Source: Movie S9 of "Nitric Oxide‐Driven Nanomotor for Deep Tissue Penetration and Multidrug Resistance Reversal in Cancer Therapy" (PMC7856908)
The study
The authors made heparin/folic acid nanoparticles loaded with L-arginine and the anticancer drug doxorubicin (HFLA-DOX). L-arginine is meant to be turned into nitric oxide (NO) by NO synthase and reactive oxygen species in tumour cells. They test how these particles behave in cultured cells, spheroids and mouse tumours.

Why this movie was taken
NO can react with superoxide to form peroxynitrite. Uric acid, a peroxynitrite scavenger, is used as a comparison condition, so the behaviour of the particles had to be checked with it present. HFLA-DOX plus uric acid is filmed with MCF-7/ADR cells (a doxorubicin-resistant cancer line). Single panel, apparently transmitted light; the microscope is not stated for this movie, and no fluorescent marker is described. The dark red line that appears is the tracked trajectory drawn on the images. The matching figure gives 30 s in total and a 50 µm scale bar, but no clock or bar is visible in the first and last frames. About half of the file's 894 frames are duplicates.

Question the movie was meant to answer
How do the particles behave over time near these cells when uric acid is present?

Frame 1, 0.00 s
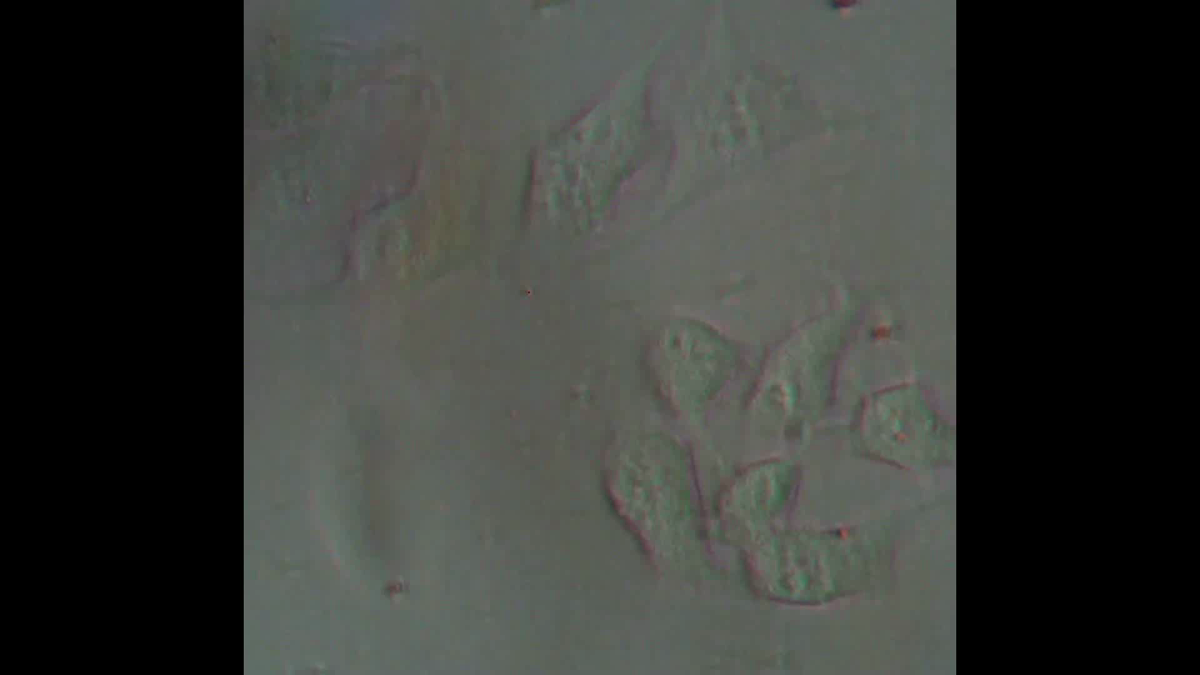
MCF-7/ADR cells sit attached to the dish in loose groups, and the HFLA-DOX particles share their medium. These cells resist doxorubicin, in other work partly because the efflux pump P-glycoprotein exports it (PMC4221289). The particles carry doxorubicin together with L-arginine, which NO synthase and reactive oxygen species from the cells should convert to NO. If NO leaves a particle unevenly, it could add a push to the Brownian jostling that any small particle receives from water. NO also combines very quickly with superoxide to form peroxynitrite, so some of it may be diverted. Uric acid scavenges peroxynitrite and its oxidising products without supplying NO, so the test is how the particles move when that branch is blunted.

At the start the cells look adherent and viable: they are spread, polygonal or spindle-shaped, with granular cytoplasm, thin processes and no obvious blebbing. Dark, compact specks lie beside and over several cells, and two smaller ones lie in the cell-free gap between the groups. They are probably HFLA-DOX, singly or in clusters: earlier heparin/folic acid/L-arginine particles measured more than 500 nm (PMC6393443), so even single ones might show as blurred spots. Debris is also possible. A tiny dot already marks one gap particle as the tracked one, but it has no path yet, so one frame cannot separate free particles from those stuck to cells or glass.

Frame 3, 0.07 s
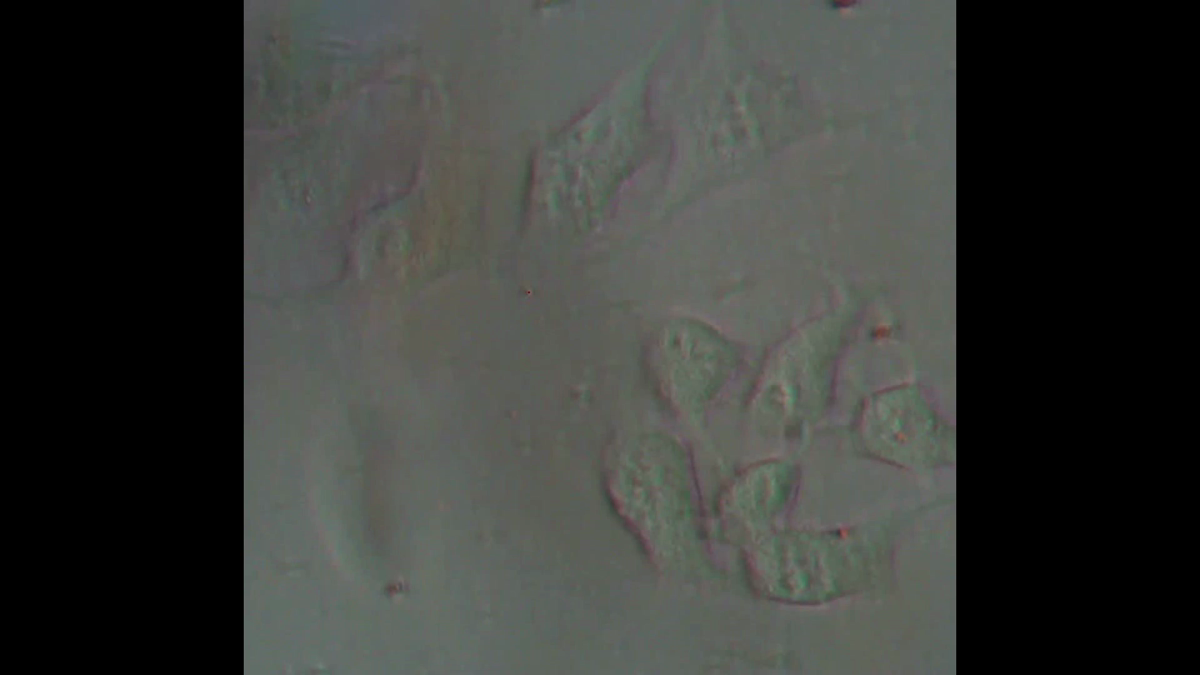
Neither the cells nor the particles visibly move over these 0.07 s, as the biology would predict. Attached carcinoma cells typically reshape and crawl over minutes, and the MCF-7/ADR cells keep the same outlines and processes here. The slight change in granular texture in the upper group is no more than compression flicker, so it is not evidence of organelle movement.

The specks on the cells and the small particles in the cell-free gap also hold their places. For a freely diffusing particle about a micrometre across, Brownian motion would give only a few tenths of a micrometre in this time, roughly the limit of what can be seen here. The stillness therefore cannot tell a stuck particle from a free one, or show whether NO adds any push with uric acid present. The tracked particle still carries only its starting dot, so no step has been recorded for it.

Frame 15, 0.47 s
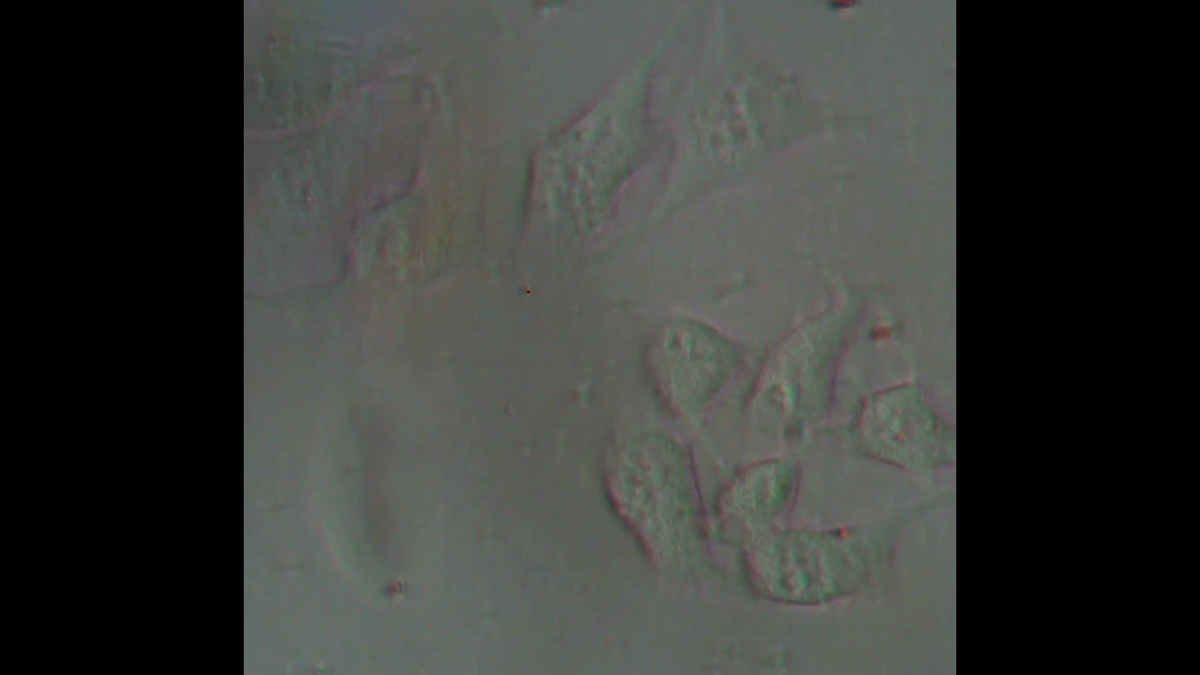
The MCF-7/ADR cells stay still over these 0.4 s, keeping their edges, processes and contacts, so any particle displacement is not the cell layer or stage shifting. The compact specks on the lower group also keep their places. That leans weakly toward attachment to the cells, although a large free cluster would diffuse slowly too.

Brownian jostling may be starting to show in the cell-free gap. The tracked particle is at most slightly offset from its marker, which is now clearer and supports reading it as the start of the track. A fainter speck, between this particle and the lower cells, appears to shift by perhaps a micrometre or so, judged roughly against cell size. A free particle about a micrometre across would diffuse roughly that far in this time, so no NO-driven push is needed. One small step at low contrast cannot exclude such a push, nor show what uric acid changes.

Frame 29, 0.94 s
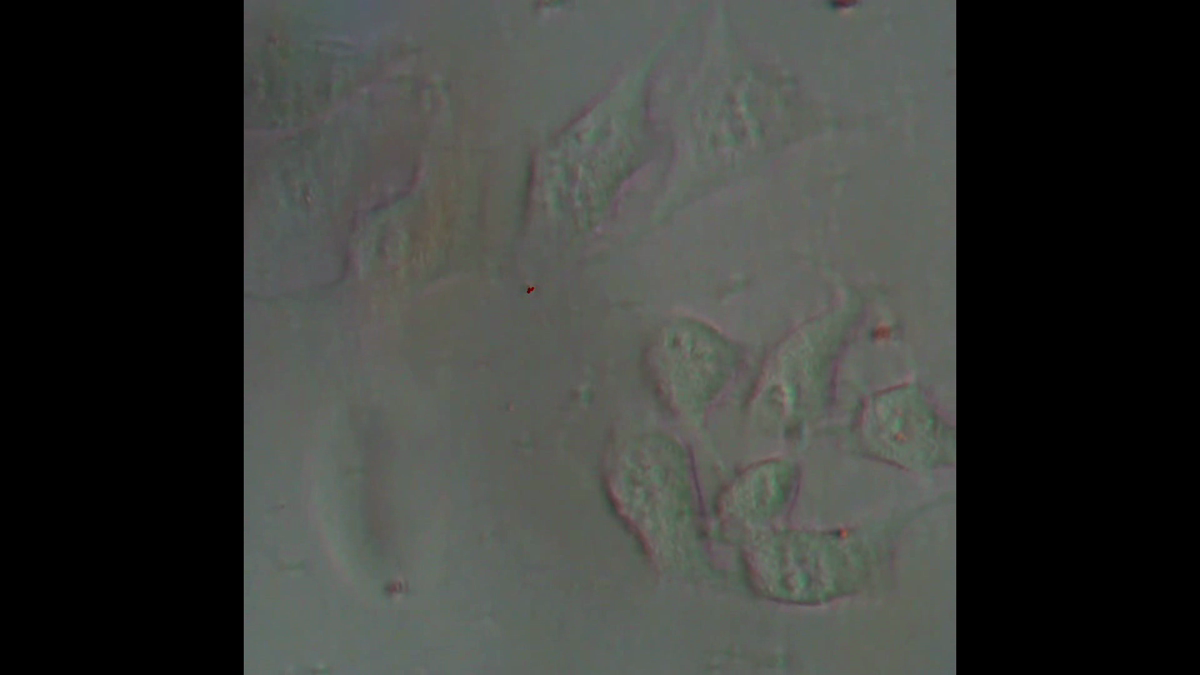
The tracked particle is now moving in the medium, so it is probably free or only loosely held. Its trajectory grows from a dot into a short, kinked path directed toward the nearby upper cells, mostly by 0.77 s, with little added afterward. This confirms that the dot was the start of the track. The net step is only about a micrometre, judged against cell size, which thermal jostling alone could give a micrometre-sized cluster in half a second.

The fainter speck in the same gap shifts by a similar amount in roughly the same direction. Two independent particles could do this by chance, or a slight flow of medium could carry both; NO-driven propulsion would not by itself align them. The MCF-7/ADR cells and the specks on them stay put, which rules out stage drift and strengthens the case that those specks are attached. A longer track is needed to tell diffusion from a sustained push with uric acid present.

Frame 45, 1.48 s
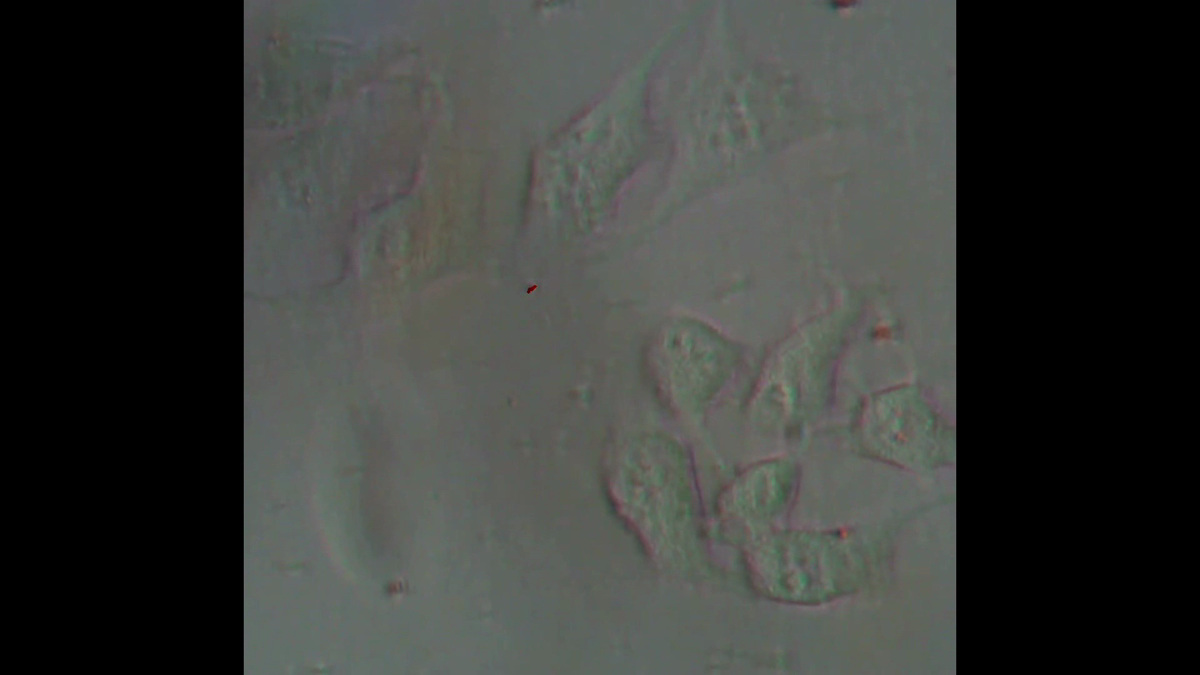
The tracked particle keeps wandering slowly in the medium, in small steps rather than a steady glide. Its track lengthens by perhaps another micrometre, judged roughly against cell size, nearly all of it by 1.21 s, and then adds almost nothing to 1.48 s. The step continues the earlier heading, so the path is becoming an almost straight short line. Two or three thermal steps can line up this way by chance, so persistence alone does not yet show an NO-driven push with uric acid present.

The fainter speck also shifts by about a micrometre toward the upper cells, but the tracked particle moves more sideways, along the gap. That partial agreement leaves a weak flow possible, with independent jostling added. The speck's contrast darkens too, probably because it moves slightly through the focal plane, although compression could contribute. The MCF-7/ADR cells and the specks on them remain fixed, still consistent with attachment.

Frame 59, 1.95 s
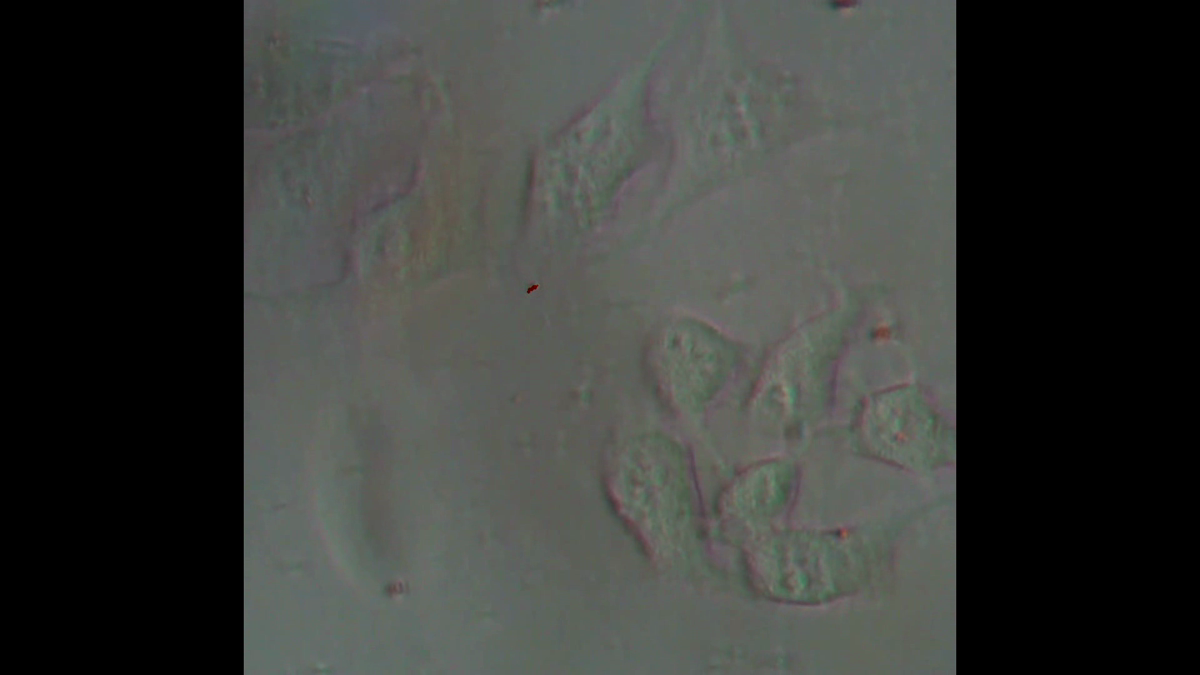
The tracked particle almost stalls in the medium, adding probably no more than half a micrometre to its track in about half a second, close to the limit of what can be read here. The small extension keeps the earlier heading, along the gap and slightly toward the upper cells. Such uneven progress fits thermal jostling, perhaps with weak drift, better than a strong, steady NO-driven push, although a weak push with uric acid present remains possible.

The fainter speck moves farther, by roughly a micrometre from about 1.72 s on, and now mostly sideways along the gap rather than straight toward the upper cells. Its heading is therefore closer to the tracked particle's, which keeps a slow flow possible; their unequal steps could reflect independent diffusion or different heights above the glass. The speck also loses contrast, probably by leaving focus again, as a particle free in depth would. The MCF-7/ADR cells and the specks on them stay fixed.

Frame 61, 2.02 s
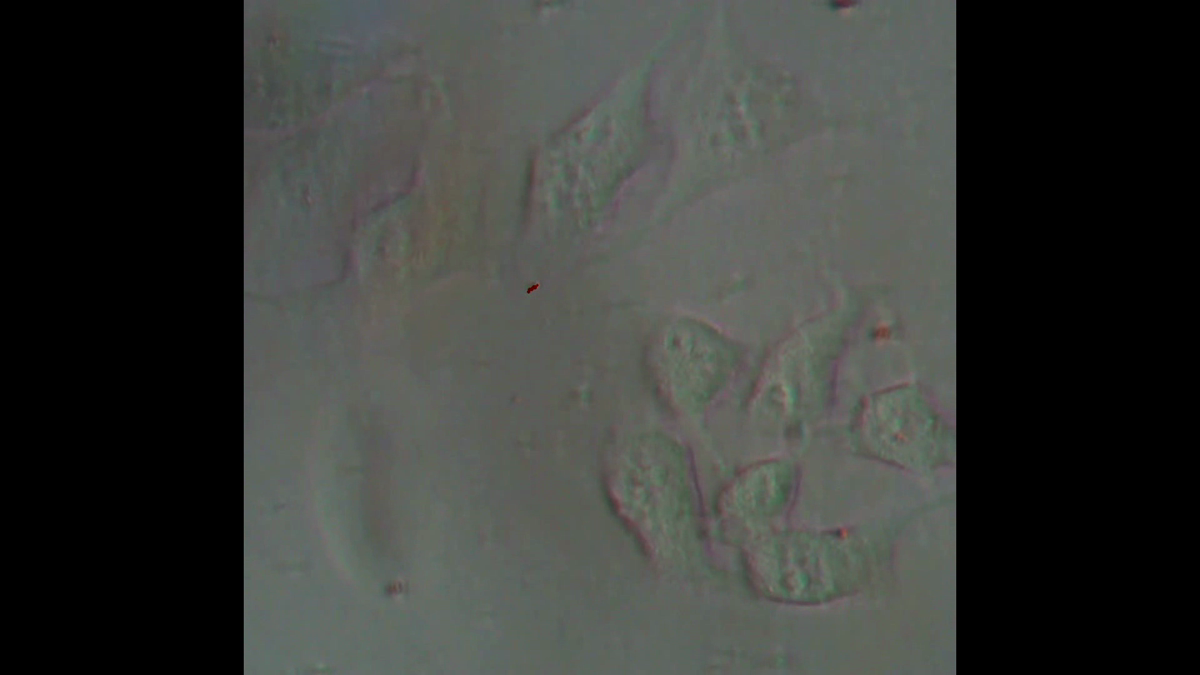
Neither the particles nor the MCF-7/ADR cells make a resolvable move in these 0.07 s. The tracked particle adds nothing clear to its path, so its near-stall continues. This is too short to tell a pause from ordinary diffusion: a free particle about a micrometre across would typically move only a few tenths of a micrometre, and a weak NO-driven push with uric acid present would add too little to see.

The fainter speck in the gap is at most a few tenths of a micrometre from its last place, which thermal jostling alone would allow. Fine texture in the cells and medium changes all at once while cell outlines stay fixed, which points to a compression refresh rather than organelle movement. The same effect could account for the speck's changing contrast, so my earlier reading that it was leaving focus is less secure. The specks on the lower cells remain in place, still consistent with attachment.

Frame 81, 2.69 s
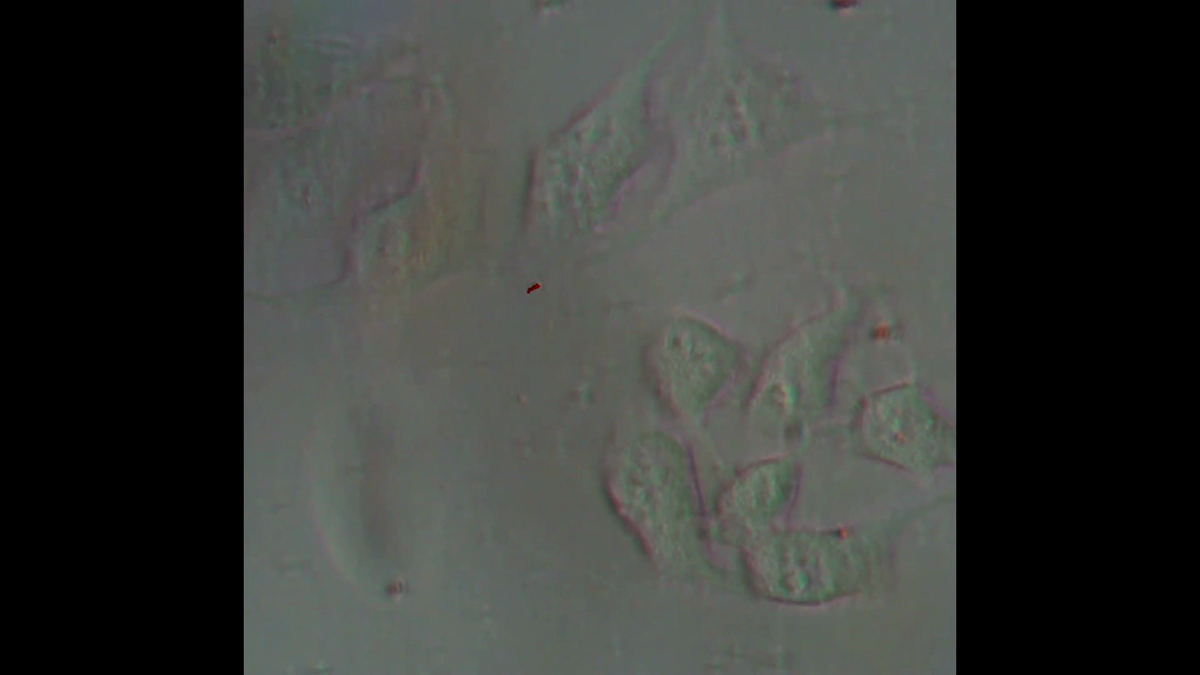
Both gap particles keep creeping through the medium, at paces that differ no more than jostling would allow. The tracked particle extends its path by less than half a micrometre, mostly along the gap. Its slow phase therefore lasts more than a second, making a strong, continuous NO-driven push with uric acid present less likely for this particle; a weak or intermittent one remains possible.

The fainter speck drifts about a micrometre farther along the gap, judged from cell size, with most of the step between roughly 2.3 and 2.6 s. A free particle about a micrometre across would typically diffuse about that far in 0.67 s, so the step needs no propulsion or flow. It continues the earlier sideways heading, and a slow flow carrying both particles cannot be excluded, because random steps of this size would mask it. The MCF-7/ADR cells and their specks stay fixed.

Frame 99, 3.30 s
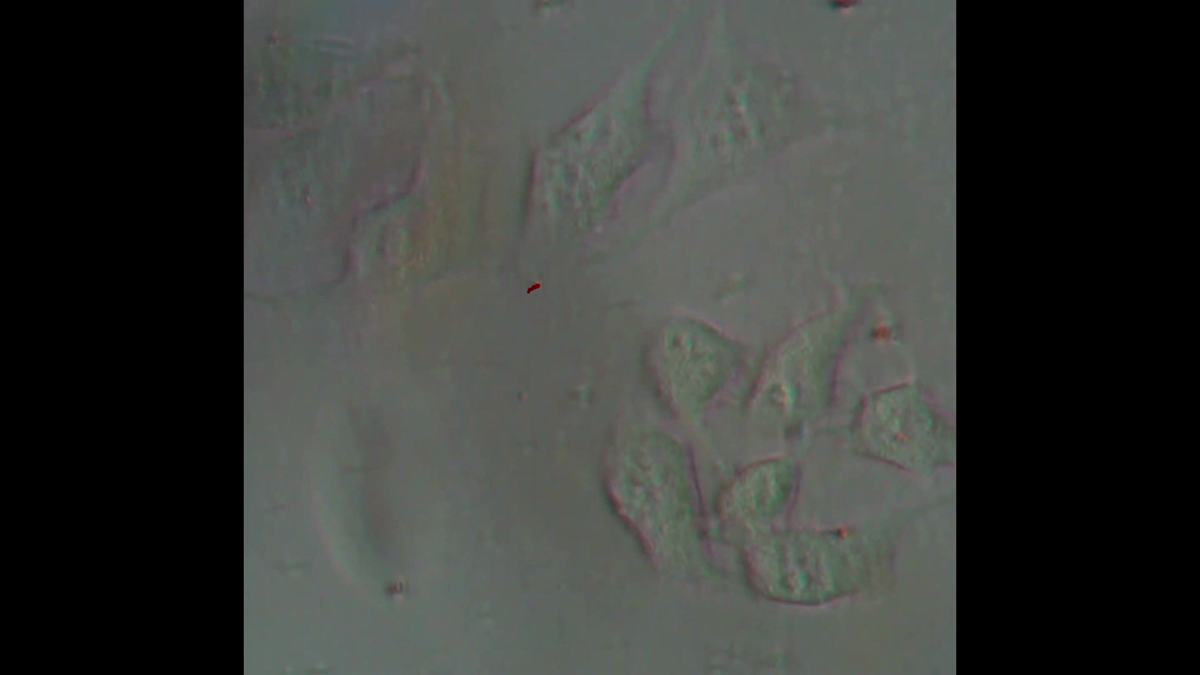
The tracked particle barely moves in the medium, adding no clear length to its path over 0.6 s. A freely diffusing cluster about a micrometre across would typically wander about a micrometre in that time. This particle is therefore probably larger, slowed by the nearby glass or loosely held there, although one small net step can also occur by chance. Its long slow phase gives no sign of a sustained NO-driven push with uric acid present, but adhesion could hide a weak one.

The fainter speck stops travelling along the gap and ends less than a micrometre closer to the upper cells, mainly after about 3.1 s. Losing its sideways heading weakens the idea of a steady flow at its height and fits thermal jostling. It also looks darker and smaller, perhaps from a change in focus, though compression could do this. The MCF-7/ADR cells and their specks stay fixed.

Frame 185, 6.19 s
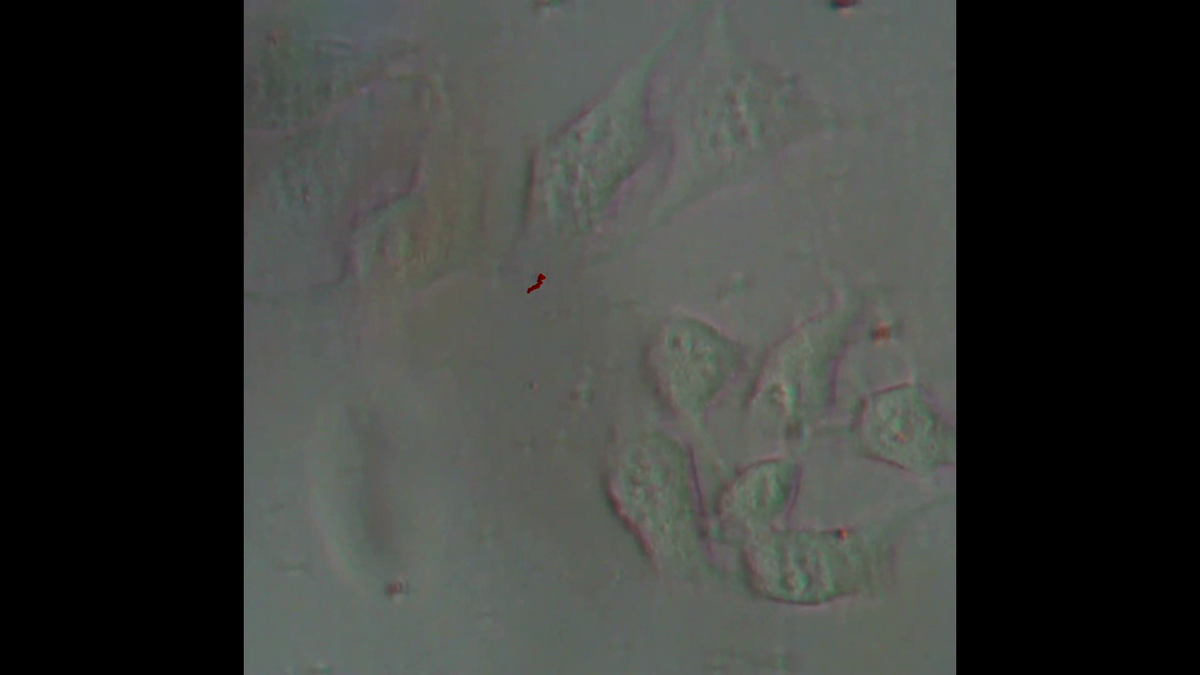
The tracked particle moves off again in the medium, so its near-stall was temporary and firm adhesion is now unlikely. Its path lengthens slightly along the old heading by 4.24 s, turns more directly toward the upper cells mainly between about 4.7 and 5.2 s, slips back by about a micrometre near 5.4 s, and then dwells near its new end. The net step is roughly 2 µm, judged from cell size, about what a free micrometre-sized cluster would diffuse in 2.9 s. Stop, turn, reversal and dwell also fit thermal jostling, so no NO-driven push with uric acid present is needed, though a weak one is not excluded.

The fainter speck ends perhaps 3 to 4 µm away, both along the gap and toward the upper cells. Since both particles have now shifted in broadly this direction, a weak shared flow beneath the jostling becomes more plausible. The MCF-7/ADR cells and the specks on them remain fixed.

